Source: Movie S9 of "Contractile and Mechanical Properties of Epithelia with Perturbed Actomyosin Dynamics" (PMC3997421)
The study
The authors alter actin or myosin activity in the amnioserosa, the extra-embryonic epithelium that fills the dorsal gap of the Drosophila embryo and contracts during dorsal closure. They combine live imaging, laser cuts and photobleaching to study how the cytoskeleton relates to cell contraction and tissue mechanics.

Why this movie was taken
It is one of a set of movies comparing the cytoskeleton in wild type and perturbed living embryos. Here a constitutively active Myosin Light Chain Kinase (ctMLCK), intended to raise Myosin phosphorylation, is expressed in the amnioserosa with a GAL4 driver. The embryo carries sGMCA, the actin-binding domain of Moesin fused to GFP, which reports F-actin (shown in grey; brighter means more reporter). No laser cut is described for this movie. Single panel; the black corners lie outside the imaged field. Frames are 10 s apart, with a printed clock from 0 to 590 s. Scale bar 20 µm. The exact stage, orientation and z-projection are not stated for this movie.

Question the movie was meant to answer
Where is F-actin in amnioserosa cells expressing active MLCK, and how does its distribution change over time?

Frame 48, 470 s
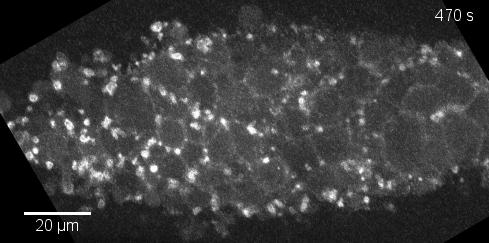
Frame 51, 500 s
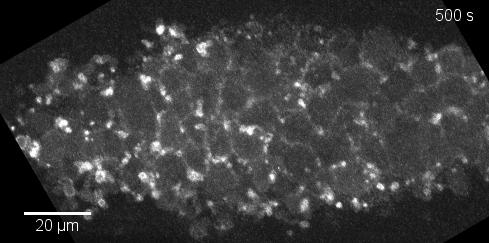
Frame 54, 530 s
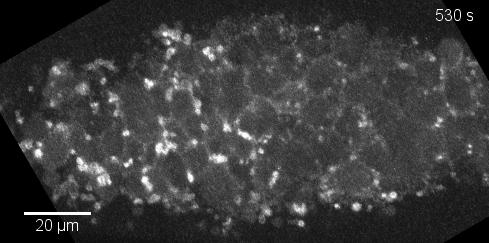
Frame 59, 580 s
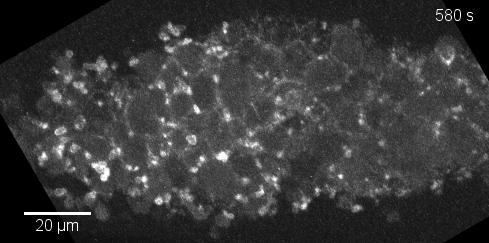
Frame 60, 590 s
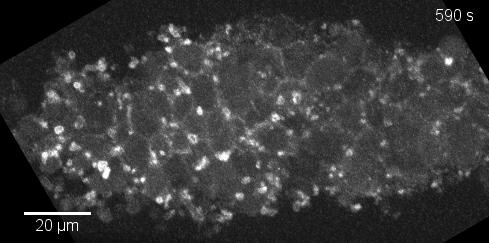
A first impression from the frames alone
A dim dome gathers F-actin at its neck, which closes before the dome retracts. Seen: a dome without a bright rim (510-520 s) gains a crescent at its tissue-facing base by 540 s. The crescent thickens to a V by 580 s and closes to one dense body of 2-3 µm at 590 s, while a faint dome remains. Established: classical bleb retraction follows assembly of a cortex around the bleb membrane, so accumulation mainly at the neck is atypical. Inference: a contractile ring may form at the neck and could even pinch the dome off, or the dome may be a whole cell constricting at its junction level. A 50 s build-up at a fixed place is hard to explain by focus alone.

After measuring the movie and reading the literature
Actin gathers at one cell blister's base
In one fly embryo with overactive myosin control, one smooth blister at the tissue edge gained a dense actin patch at its base rather than around its rim, but bright actin lies below the edge almost as often where no blister was chosen, and no pinching off was seen.

One dome in one embryo shows the pattern, and a scan of the margin does not securely establish a rule. Base-brightest actin with a dim tip occurred in 22 of 453 S9 protrusion frames, against 33 of 1150 at positions chosen without regard to domes. No membrane label, depth series or later footage exists to test a neck ring or pinching off.

What is seen: amnioserosa cells expressing active MLCK carry many dense actin foci and bulge outward. At the upper right margin a smooth dome, 6-7 µm wide, ends the movie with a dense actin body at its tissue-facing base. From 540 to 590 s its tip stays at 54-65 grey levels, while the base rises from 141 to 182-189. The same measure detects a tip cap at 490-500 s, so a bright rim in this plane would have been found. Neighbouring regions do not brighten with it, and sharpness is steady then.

Parts of the first reading fail. The cap is still fading at 510 s. The base signal rises mostly as a step by 540 s. The bright object's length goes up and down, so closure is not shown. The dome drops back about 1.2 µm and stops; retraction is not recorded. The body is of ordinary brightness for this film, and 106 of 419 tissue boxes show a similar rise at some time.

The site's history argues against pinching off. A dense body sat there inside a dim dome at 450 s, dispersed into a cap by 480-490 s, and the dome then swelled again. A second dome gathered actin at its flank and condensed within a faint halo by 190 s. I infer an expansion-contraction cycle of a bleb or bulging apical surface. The cell that owns the actin, its contraction, and the role of MLCK are untested. Overlap with a neighbour's focus at a curved edge remains a serious rival.

Sustained base patches were absent from wild type (0 of 475 frames) and DiaCA (1 of 737, not sustained), but those embryos have few bright foci, so this says little about blebs.

The source paper already says some foci in this genotype assemble and disassemble in place, 'probably associated with bleb contraction'; Fig. 5C shows dense foci and faint domes, with no sequence. Actin at bleb necks is known in zebrafish germ cells, and myosin and cofilin-1 in leader-bleb necks. What remains is a small question, from one dome, about where the new cortex forms first.

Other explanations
1. Actin of a neighbour, of the dome's near face, or of a focus beneath it, overlying the base in a single 2-D panel: 0.28. For: 2.9% of chance margin positions look the same; 106 of 419 boxes show a comparable rise. Against: the arc follows the dome outline and shifts sideways with it (arc x 455 to 448).
2. Contractile ring closing the neck, with or without pinching off: 0.07. For: arc, V, compact body. Against: length not monotonic, no ring resolved, dome still attached and not clearly shrinking at 590 s, an earlier body at this site dispersed. Neck width could not be measured.
3. Whole cell being extruded: 0.04. For: size. Against: no loss seen; delamination number and timing are unchanged by ctMLCK in PMC12402285.
4. Focus or display artefact: 0.01. Against: a check.

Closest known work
Nearest: PMC3997421 (source; passages read): same movie, foci linked to bleb contraction. Left as new: only where in one dome the actin appears first.
PMC3989058 (passages read): growing blebs start without F-actin, then a cortex forms and contracts; actin brushes at bleb necks of zebrafish germ cells. Differs: migrating cells, anchoring role.
PMC8253594 (passages read): myosin and cofilin-1 at leader-bleb necks. Differs: confined cancer cells, persistent blebs.
PMC4632591 (passages read): 10-30 s expansion, 1-2 min retraction; a model with a new cortex inside the whole bleb.
PMC12402285 (passages read): ctMLCK amnioserosa, medioapical myosin, unchanged delamination; no bleb passage returned.
PMC3174941 (passages read) and PMC4718732 (passages read): amnioserosa contractility; no bleb passage returned.
PMC13213987 (search result only): membrane invaginations at bleb bases.

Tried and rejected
Refocus, drift and repeated frames. Neck width from the outline: below y~50 it includes adjoining tissue, unusable. New-blob search: 34 sudden large blobs, including the target (frame 55) and its predecessor (frame 46). Automated margin scan: in S9 the brightest bright sector was right 10, lower right 14, base 22, lower left 12, left 11, so not confined to the base (the tip and upper sectors are empty by the dim-tip rule); hits were not checked one by one by eye. It counts ripples of the margin as protrusions, so it is not a bleb count. Lower-margin domes by eye: no base arcs picked out, actin at flanks or elsewhere. S10 margin: no comparable sequence seen, but no actin or membrane label.

